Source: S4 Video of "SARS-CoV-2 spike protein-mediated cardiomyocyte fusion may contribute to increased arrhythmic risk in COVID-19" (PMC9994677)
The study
The authors transfect cardiomyocytes made from human induced pluripotent stem cells with a plasmid for the SARS-CoV-2 spike protein, without live virus, and examine cell shape, electrical activity and calcium handling, with untransfected and empty-vector cells as comparisons.

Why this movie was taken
It is one of several calcium recordings, here of cells transfected with the untagged spike protein (CoV-2 S). The cells are loaded with the dye Fluo-4 (green, brighter when cytosolic calcium rises); the green does not mark the spike protein. They are kept at 37°C and stimulated electrically at 1 Hz by field pacing. Single panel, light microscope, 40X objective. The methods give 20 ms per frame for 20 s; the file has 1000 frames but only about 500 distinct ones, so the true interval between distinct images is unsure. No clock or scale bar is printed.

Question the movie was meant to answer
How does calcium behave over time and across the field in spike-transfected cardiomyocytes under 1 Hz pacing, and does it follow the stimulation?

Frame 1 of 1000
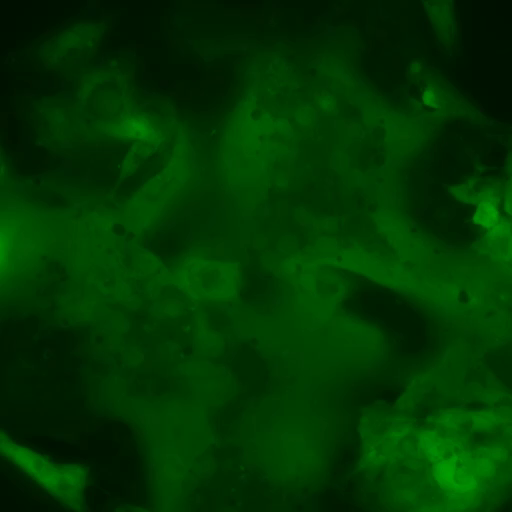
These human iPSC-derived cardiomyocytes form a connected but uneven sheet, with cells in broad, merging patches, a few separate spindle-shaped or polygonal cells, and cell-free gaps between. In a working cardiomyocyte, each pacing pulse should depolarise the membrane and open L-type channels. The entering calcium triggers ryanodine receptors to release more from the sarcoplasmic reticulum, then SERCA and the sodium-calcium exchanger clear it before the next beat. Gap junctions normally spread excitation, so coupled cells rise almost together. At 1 Hz, Fluo-4 should therefore flash once per second across the sheet; the test is whether spike-transfected cells keep that one-to-one response, or skip, fire extra releases or fall out of step.

At this moment the sheet carries a dim, fairly even Fluo-4 signal with no wavefront. Without a resting reference, one frame cannot say whether calcium is high or low in its cycle. One nucleus-sized spot in the upper central sheet is brighter than the cytoplasm around it and could be a local release or simply a dye-rich structure. A clump of piled-up cells and several small, compact cells are much brighter. They may hold raised calcium because they are stressed or dying, but thickness and uneven dye loading could do the same, since Fluo-4 is not ratiometric. Nothing here shows which cells express spike, so only changes within each cell over time will be informative.

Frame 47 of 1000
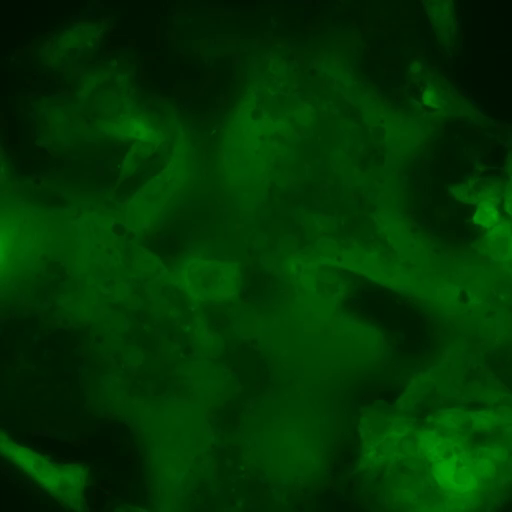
The sheet clears calcium and then releases it again, together across the field. Fluo-4 falls steadily from frame 1, is lowest at 43 and is past halfway up by 47 in the central sheet, the left-hand patches and the piled-up clump. Frame 1 was thus near the top of an earlier transient. The slow fall and quick rise fit SERCA and sodium-calcium exchange removing calcium, then a new ryanodine-receptor release.

The bright spot in the upper central sheet fades almost to the level of its surroundings by about 25, so it was a transient local calcium rise rather than fixed dye. A second small rise, at the foot of the sheet near its lower end, comes and goes around 25, while the sheet is between releases. Both are probably local store releases that do not spread.

As calcium rises, the edge of the left-hand patch and the cells beside the gap move, so the release is driving contraction. No wavefront is resolved, as expected if field pacing or fast gap-junction spread excites the cells nearly together. The clump dims and brightens too, which weakens the idea that its cells are dying. At 20 ms per file frame the timing fits 1 Hz, but one new rise cannot establish one-to-one capture.

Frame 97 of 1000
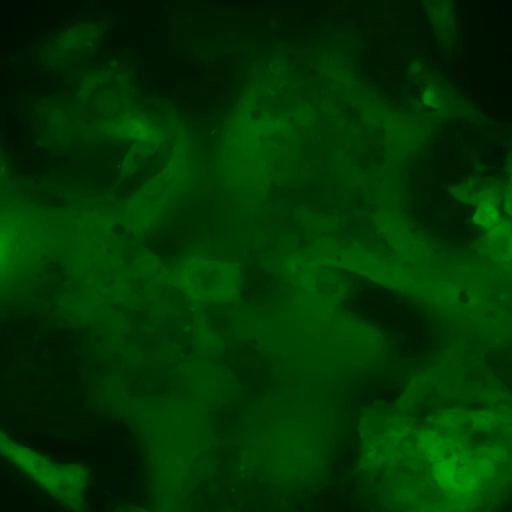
The sheet completes one full calcium cycle and begins the next, now giving two successive rises to compare. Fluo-4 peaks near frame 51, falls to its lowest at 93 and is up again at 97. The half-rises are 50 file frames apart, or 1 s at 20 ms each, so these cells are probably following the pacing one-to-one; spontaneous beating at that rate isn't excluded.

The left-hand patch, polygonal cell, central sheet and clump rise together, but small sites add releases of their own. The spot in the upper central sheet, about one nucleus wide, flares again and peaks near 57, a little after the sheet. A spot in the left-hand patch does the same, and the site at the foot of the sheet brightens around 85-93, before the next beat. These are probably local clusters of ryanodine receptors releasing more, or later, than the cytoplasm around them.

The patch edge is pulled farthest at 47-49 and has returned by about 59, while Fluo-4 has barely lost a quarter of its rise. Relaxation thus starts well before the dye signal falls, probably because Fluo-4 holds calcium tightly. At 97 the edge is again at its farthest, but travels about a third less than on the beat before.

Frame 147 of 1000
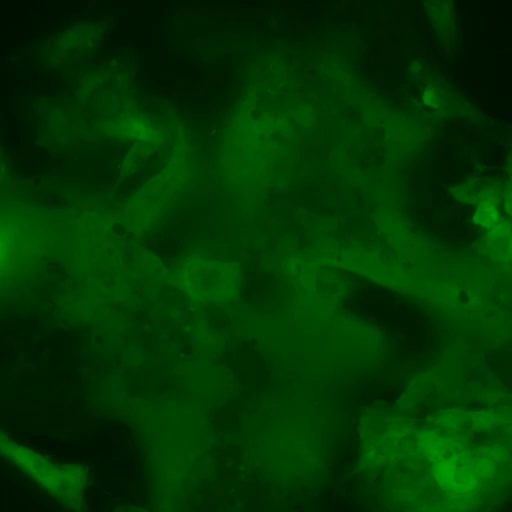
The sheet completes another calcium cycle and fires a third release on schedule. Fluo-4 peaks at 101, declines steadily to its lowest at 143 and is up again by 147. Rises have now come 50 file frames apart twice, so one-to-one following of 1 Hz pacing looks more likely, although no stimulus mark is visible and 1 s depends on the uncertain frame interval. No beat is skipped in the left-hand patch, central sheet, polygonal cell or clump.

The spot in the upper central sheet flares again after this beat, more weakly than before, peaking near 107. A second spot lower in the same area brightens strongly at 97-111. Local release therefore varies from beat to beat and place to place, while the shared beat stays regular.

At 147 the patch edge moves about half as far again as at 97, although calcium has reached the same fraction of its rise at both frames. The difference is therefore a real variation in how the cells pull here, not a shift in beat timing; uneven local release or changing pull from neighbours could cause it. The compact cells by the right-hand gap stay bright even at the trough, so their raised signal is not simply the beat, although they also brighten on each beat.

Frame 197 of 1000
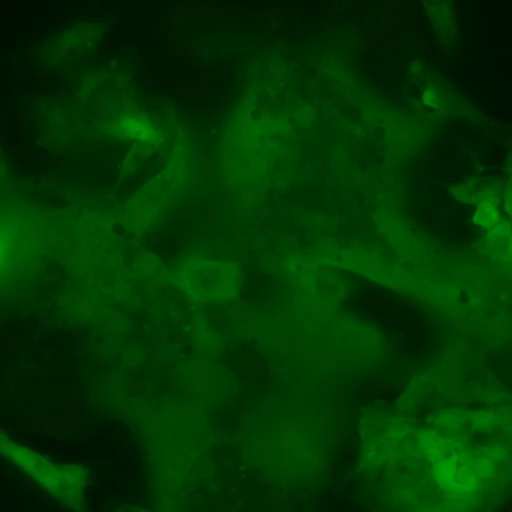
The sheet clears its third calcium load and fires a fourth release, again 50 file frames after the last, but one cell fails to clear. Fluo-4 peaks at 151 and falls to its lowest at 193 in the left-hand patch, polygonal cell, central sheet and clump. The cell above the spindle-shaped cell also rises with the third beat, then stays high through 193, when the others have recovered. On the two earlier beats it cleared almost fully. Its release is probably prolonged, or its uptake briefly overwhelmed, on this beat.

Two spots in the upper central sheet, one at the site seen before and one at its left margin, flare just after the beat, peaking near 153-155. They fade before the next release, so local release keeps recurring without spreading.

The patch edge already begins to round at 155 while Fluo-4 is still bright, so the cells start relaxing before the dye signal has fallen far. Fluo-4 binds calcium tightly and probably stays bright after free calcium starts to drop. At 197 the edge is near its farthest, a smaller excursion than at 147 although calcium has risen just as far, so contraction strength at this edge varies between beats.

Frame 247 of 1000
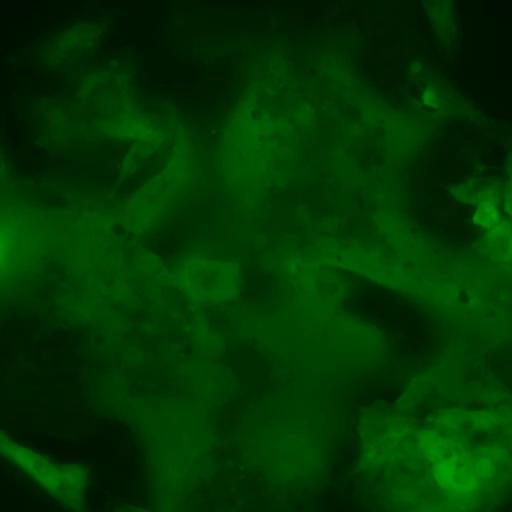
The sheet clears its fourth calcium load and releases a fifth, again 50 file frames later. Fluo-4 peaks at 201, falls to its lowest at 243 and is up by 247 in the left-hand patch, polygonal cell and central sheet, so regular one-to-one following still fits.

The cell above the spindle-shaped cell adds the fourth release on top of calcium it had not cleared, so it is brightest at 197-205. It then clears to its usual low level by about 237. At 247 it rises together with its neighbours, but only about half as far as on the first two beats. Its timing is therefore normal; the smaller release probably follows the prolonged one because its stores are not yet refilled.

The spot in the upper central sheet flares again, peaking near 207, as do others at the left margin and lower in the same area around 201-203. They fade while the sheet relaxes, and none spreads.

At 247 the patch edge is pulled about as far as on the fourth beat. The large and small excursions no longer alternate, so an alternating beat strength is not established.

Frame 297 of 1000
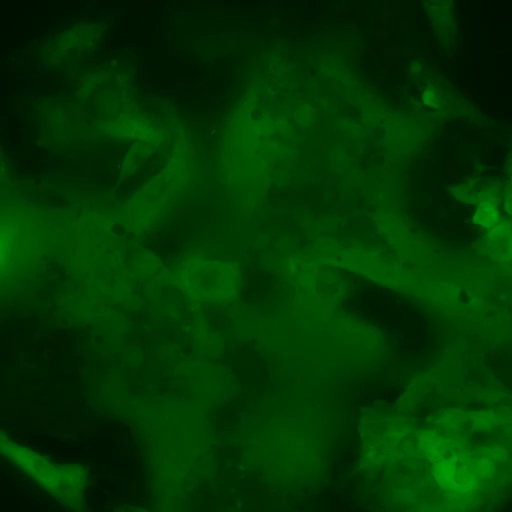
The sheet clears its fifth calcium load and releases a sixth, again 50 file frames after the last. Fluo-4 peaks at 251, falls to its lowest at 293 and is up by 297 in the left-hand patch, central sheet, polygonal cell and clump together. This is probably continued one-to-one following of 1 Hz, with no skipped beat.

The spot in the upper central sheet now fires late. It shows only the general rise at 251, then brightens sharply at 259-265, about a quarter of a second after the sheet, while its surroundings are already dimming. The delay shows that this release is triggered separately from the beat, probably by its own ryanodine receptors. The site at the foot of the sheet also brightens at 257-275, during the decline, and then clears.

At 297 the patch edge is pulled as far as at 247, and calcium has reached the same fraction of its rise, so these two beats match.

The cell above the spindle-shaped cell again rises on time but modestly, and clears fully. A simple delay therefore does not explain its smaller beats.

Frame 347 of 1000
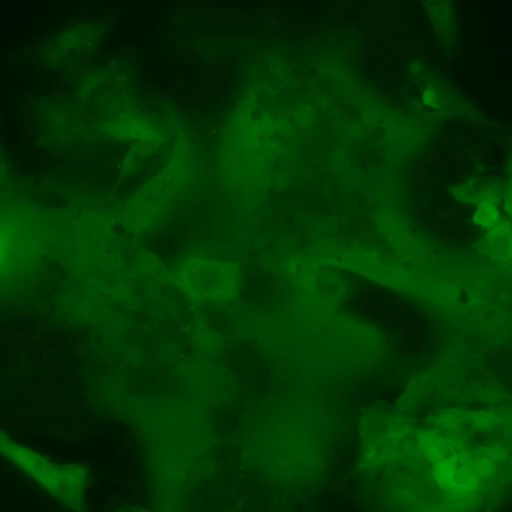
The sheet clears its sixth calcium load and releases a seventh, again on schedule. Fluo-4 peaks at 301, falls to its lowest at 343 and is up by 347 in the left-hand patch, central sheet, polygonal cell and clump, with no skipped beat. The spot in the upper central sheet flares with this beat once more, starting near 299 and peaking near 305, then fades.

The rises so far are spaced 50 file frames apart to within about a third of a frame, or roughly 6 ms. Spontaneous beating in iPSC-derived cardiomyocytes often drifts more, so capture by the pacing is the likelier explanation, though not proven. The late flare at 265 did not shift the following beat, so these local releases do not set the rhythm.

The decline occupies most of the interval, leaving little flat rest before the next release. SERCA and the exchanger probably clear calcium slowly, as is common in these immature cells, although Fluo-4 buffering could prolong the decay; this movie alone cannot assign it to spike. The cell above the spindle-shaped cell again brightens only modestly, so the prolonged rise from 147 to about 213 remains its exception.

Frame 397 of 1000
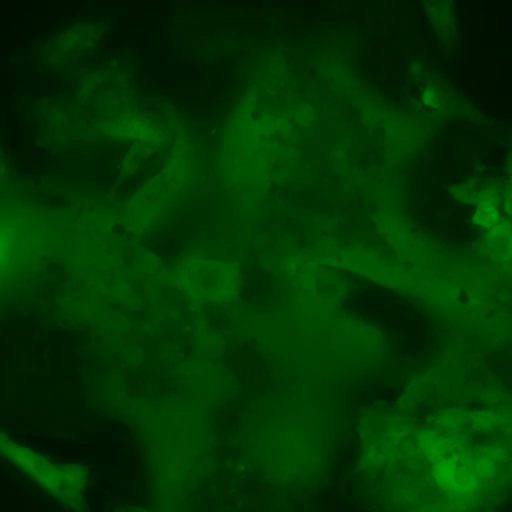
The sheet clears its seventh calcium load and releases an eighth, again 50 file frames after the last. Fluo-4 peaks at 351, falls to its lowest at 393 and is up by 397 in the left-hand patch, polygonal cell, central sheet and clump together. Seven on-schedule intervals, with no skipped beat, further favour one-to-one capture at 1 Hz.

Two spots in the central sheet, the recurring one above and one at its left margin, give their strongest flares yet, peaking near 355-357 and fading by about 373. They come and go within the same beat in which neighbouring rounded bodies change little, so they are local calcium releases rather than structures moving through focus. Each stays about one nucleus wide, and the release probably dies out before it can recruit the next cluster of ryanodine receptors. A spot in the left-hand patch brightens at 383-391, just before the beat, so release there can occur without a pulse.

At 397 the patch edge is pulled about as far as at 347, and its smaller travel than at 47 or 147 is not explained by timing, since calcium has risen equally far at each.

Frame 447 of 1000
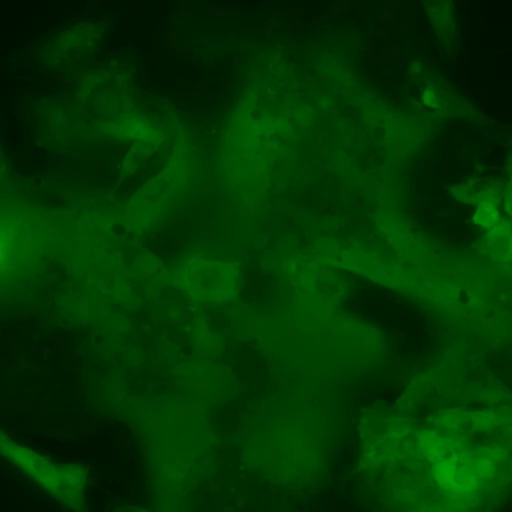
The sheet clears its eighth calcium load and fires a ninth release, 50 file frames after the last. Fluo-4 peaks at 401, falls to its lowest at 443 and is up by 447 in the left-hand patch, central sheet, polygonal cell and clump together. Eight on-schedule intervals, with no skipped beat, keep one-to-one capture the likeliest reading.

The recurring spot in the upper central sheet stays silent on the eighth beat, its first clear failure to flare. At 447 it is already brighter than its surroundings, starting in step with the ninth. Its stores may have filled further during the pause. Meanwhile the site at the foot of the sheet makes its largest release, from about 401 to 437. It spreads to about one and a half nuclear widths before it dies out, a small, self-limited wave.

At 447 the patch edge is at its farthest for this beat, but this is its smallest excursion so far, whereas the cells by the gap move as far as ever. Calcium has risen as far as at earlier matching frames, so contraction is locally weaker here rather than only beginning.

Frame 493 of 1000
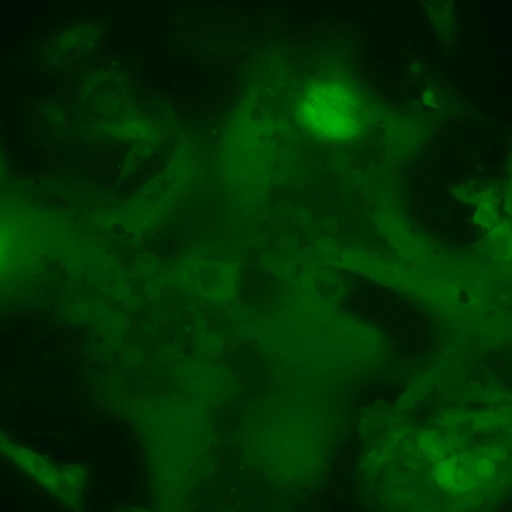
The recurring release site in the upper central sheet escapes its usual bounds and starts a slow calcium wave. The spot rises in step with the ninth release at 447-451, as on most earlier beats, but instead of fading it widens and brightens to about three nuclear widths by 493, while Fluo-4 falls in the surrounding sheet, left-hand patch and clump. A spot at the left margin flares at 449-457 too, and that one dies out.

This slow outward spread, near two nuclear widths per second, probably reflects ryanodine receptors releasing stored calcium, which triggers their neighbours by diffusion. A paced action potential should instead raise calcium throughout the cell almost at once. Because the wave grows from a beat-locked flare, the paced release, added to well-filled stores, probably tipped it over the threshold for spreading.

The signal stays in a roughly cell-sized area, so the surrounding cells are not visibly recruited. Store overload or leaky ryanodine receptors could favour such a wave, but IP3-driven release could too. Spike cannot be blamed from this one event. The rest of the sheet keeps its beat, with the next release not yet due at 493.

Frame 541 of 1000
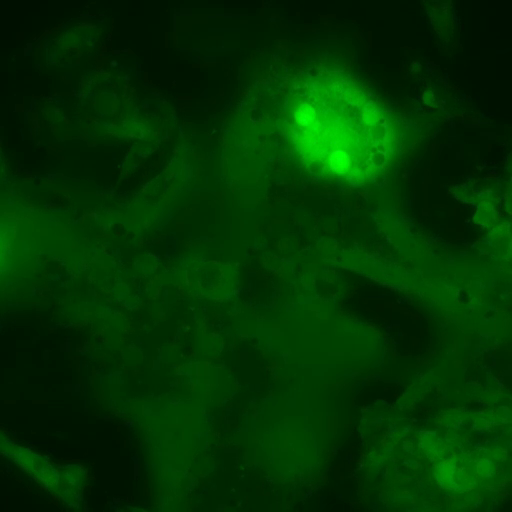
The slow calcium wave sweeps on through the upper central sheet while the rest of the sheet fires its tenth release on schedule, peaking at 501 and low again by 541. The front advances at a steady pace in all directions, lighting three rounded bodies in turn, then slows toward the right-hand gap by 533-541 with a sharp outline. It has probably reached the cell's border there, with little calcium crossing to neighbours. The still-dark part of this area below the front rises with the tenth release, as it did with the ninth, so it remains excitable and responds to the beat ahead of the wave.

The rounded bodies, now brighter than the cytoplasm, are probably nuclei, where Fluo-4 often shines more strongly. Three within one outline suggest a multinucleate cell. In other work, spike-expressing iPSC-derived cardiomyocytes fuse into syncytia with nuclei in clusters or rosettes (PMC8610601), but tightly coupled cells could look the same here. The dark rounded bodies are probably vacuoles or lipid droplets.

Calcium stays high behind the front so far. Uptake may be slow to overtake such a large release, or calcium may be entering through a damaged membrane.

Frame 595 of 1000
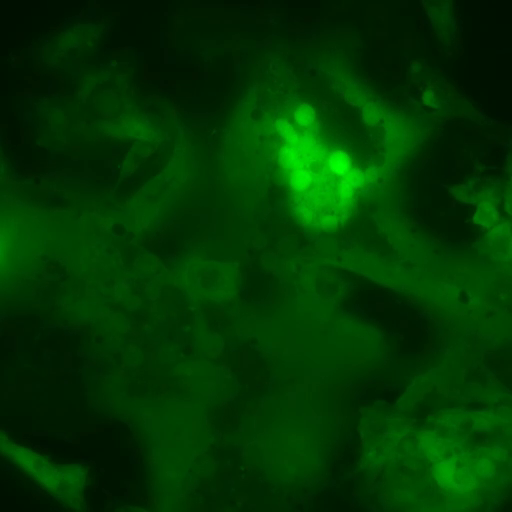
The slow calcium wave has met its right-hand border and keeps spreading into the lower part of its territory, while cytoplasm behind it recovers. Its downward front runs at an unchanged pace, about two and a half nuclear widths per second, lighting more rounded bodies by 595. Between the original three, Fluo-4 starts fading by 559-568 and leaves a dark clearing by 595, beginning near where the wave started. SERCA is probably refilling the stores there while release continues ahead, so this is a self-propagating, self-clearing wave, and my suggestion of membrane leak at 541 now fits poorly.

The rounded bodies stay bright beside cleared cytoplasm, as expected of nuclei, which lose calcium slowly through their pores. So many nuclei in one continuous wave strengthen the case for a multinucleate cell, though tightly coupled cells remain possible and spike expression is unseen.

The surrounding sheet brightens on schedule by 550 and falls again, still keeping its own beat. The unlit lower part of the territory also brightens at 547-551, before the front arrives, so the beat still reaches it.

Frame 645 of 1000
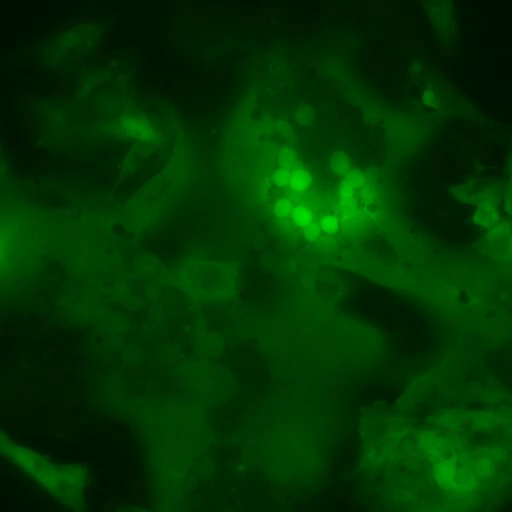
The slow calcium wave runs into the lower border of its territory and dies down as the cytoplasm clears in the order it was filled. The front lights more rounded bodies by 612, then stalls along the lower edge around 620, creeping only toward its two sides. Behind it Fluo-4 falls from top to bottom, leaving the centre dim by 645, probably as SERCA recaptures calcium. No wave re-enters the cleared area.

The rounded bodies reached first fade while later ones stay bright, as expected of nuclei losing calcium slowly. About a dozen now form a ring in one wave territory, which resembles the nuclear rosettes of spike-induced cardiomyocyte syncytia (PMC8610601) better than separate coupled cells, though cell borders and spike are unseen.

The surrounding sheet is brighter by 603 and declines through 637, still keeping its beat. The cell above the spindle-shaped cell rises with that beat but stays high through 645, repeating the prolonged rise it made between 147 and 213. A spot in the left-hand patch also gives a strong flare around 603. Local loss of control over release is therefore not confined to the wave territory.

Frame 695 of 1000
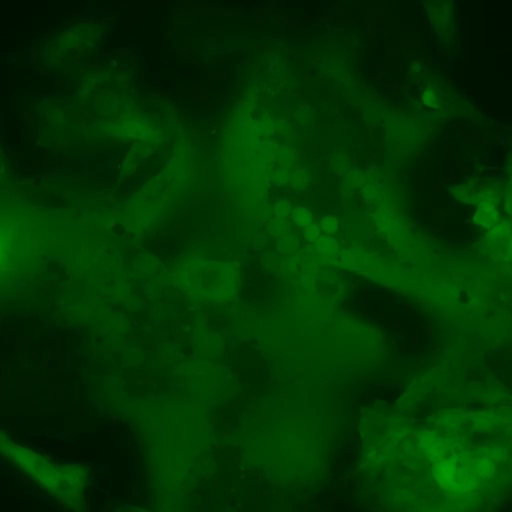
The slow calcium wave ends here as its territory clears from where the wave began toward its lower border. The last bright cytoplasm, along the lower and right margins, fades through 653-678. The nucleus-like bodies lag behind. The left pair dims well before the lower row, which is still the brightest at 695, matching the order of filling and slow calcium exit through nuclear pores. More rounded bodies emerge beneath that row as the glow fades; if they are nuclei in the same territory, it holds more than the dozen in the ring, further supporting a syncytium.

The sheet peaks at 651 and is low by 693, still on its 1 Hz beat, but the part of the territory cleared first rises only about a fifth as far as it did before the wave. That area beat with the sheet until the wave came, so depleted stores, or ryanodine receptors still refractory, probably explain the lost response. The cells on the left flank of the territory take this beat more strongly and stay raised, so some calcium may have crept into them.

The cell above the spindle-shaped cell adds this beat to its uncleared calcium and then recovers. The site at the foot of the sheet makes another local release at 649-681.

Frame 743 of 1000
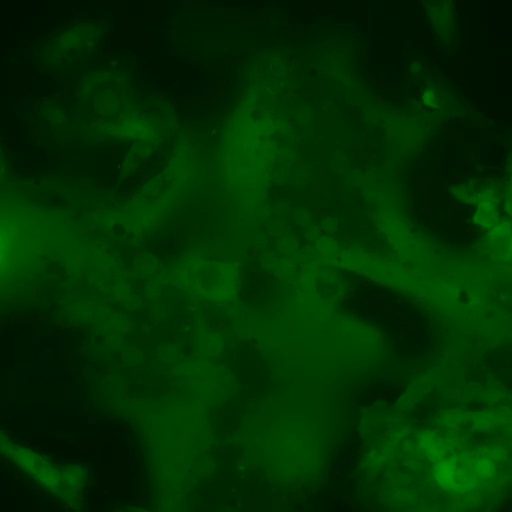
The wave territory finishes returning to a low calcium level while the surrounding sheet completes another beat. Fluo-4 in the sheet peaks at 701, 50 file frames after the previous release, then falls gradually through 743, so it probably still follows the 1 Hz pacing.

The nucleus-like bodies fade steadily across this beat. The lower row, brightest at 695, is only slightly brighter than the cytoplasm around it by 743, and the upper ones have nearly vanished. This decay, lagging the cytoplasm by up to nearly a second at 20 ms per frame, fits calcium leaving nuclei through their pores. Recovery of the whole territory also argues against lasting membrane damage.

No second wave starts, and the small rise inside the territory at 701 is no larger than the out-of-focus glow in the cell-free gaps. The same area beat clearly before the wave. Its upper part cleared by about 595, so ryanodine-receptor refractoriness, usually well under a second in other cardiomyocytes, now looks a weaker explanation than depleted stores, or a failure of excitation caused by the wave.

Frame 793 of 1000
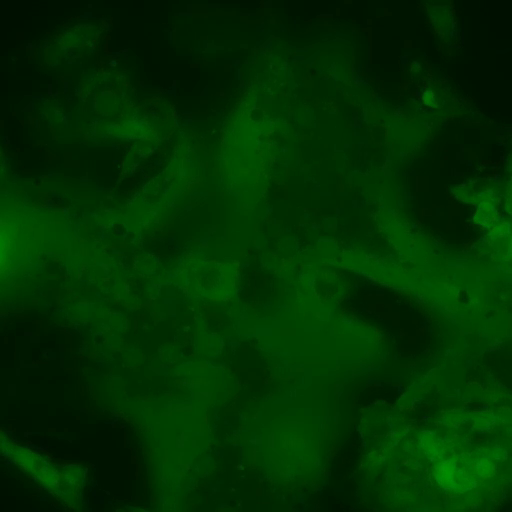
The sheet fires its fifteenth release and clears it while the wave territory settles to a dim state without starting another wave. Fluo-4 peaks at 751 in the left-hand patch, central sheet and piled-up clump together, then declines to a low level by 785-793, with the next release not yet evident. The fourteen intervals since frame 45 average 50.0 file frames and differ by less than half a frame, so the large calcium wave neither reset nor delayed the surrounding beat. This again favours pacing capture over drifting spontaneous activity.

The nucleus-like bodies in the lower row are now barely brighter than their cytoplasm, completing the slow decay expected of calcium leaving nuclei. Nuclei and cytoplasm both end below their level before the wave, while neighbouring cells keep their own trough level. Calcium pumped out during the wave, and the missing beats since, probably leave this territory with less calcium than usual.

The territory's interior shows only a faint rise at 751, no more than its neighbours' glow could give. With resting signal also low, depleted stores fit at least as well as poor excitation; spike expression there remains unseen.

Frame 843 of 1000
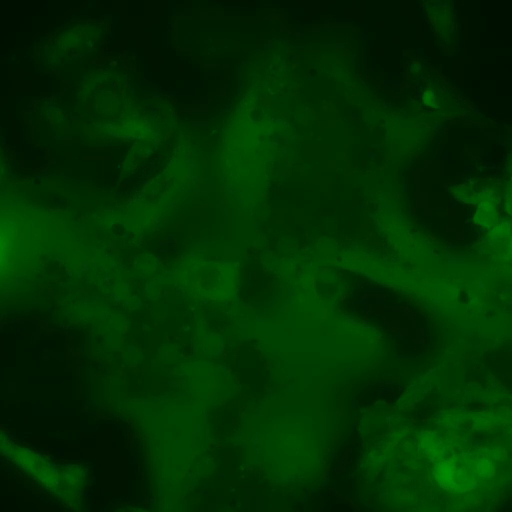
The sheet fires its sixteenth release and clears it, with no new wave. Fluo-4 peaks at 801 in the left-hand patch, polygonal cell, central sheet and clump, falls from about 810 and is low by 835-843. The fall again fills most of the interval, so SERCA and the exchanger probably still remove calcium slowly. Fifteen intervals average 50.0 file frames, favouring one-to-one capture, and no beat is shortened after the wave.

The wave territory stays dim inside while its neighbours brighten. Its small rise has grown slightly on each beat since the wave, although the glow in the cell-free gaps has not, so some of it is probably the territory's own returning response. A gradual return fits stores refilling over several beats better than a fixed loss of coupling, since the same area beat normally before the wave.

The lower row of nucleus-like bodies holds its faint outline from 793 to 843, so what remains is probably resting dye signal in the nuclei rather than calcium still leaving from the wave.

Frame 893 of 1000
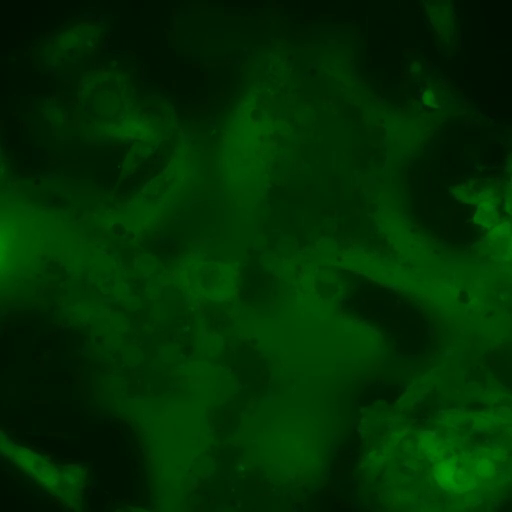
The sheet fires its seventeenth release and clears it without an extra wave. Fluo-4 peaks at 851 in the left-hand patch, polygonal cell, central sheet and piled-up clump together. It still holds over a third of its rise at 876 and keeps falling to 893, with the next rise not yet evident. Sixteen intervals average 50.0 file frames, so pacing capture remains the likeliest reading, with no missed or added beat in the surrounding sheet.

The clump again brightens and dims with the sheet, so many of its cells still release and recapture calcium late in the recording despite their high baseline.

The wave's starting site fires again, for the first time since the wave. The same nucleus-sized spot brightens with this beat at 847-853 and fades by about 861, at roughly half its earlier strength and without spreading. The rest of the territory still rises only weakly. Its stores are therefore probably refilling, with the starting site the first to release strongly again. Why that site is so ready to release cannot be tied to spike here.

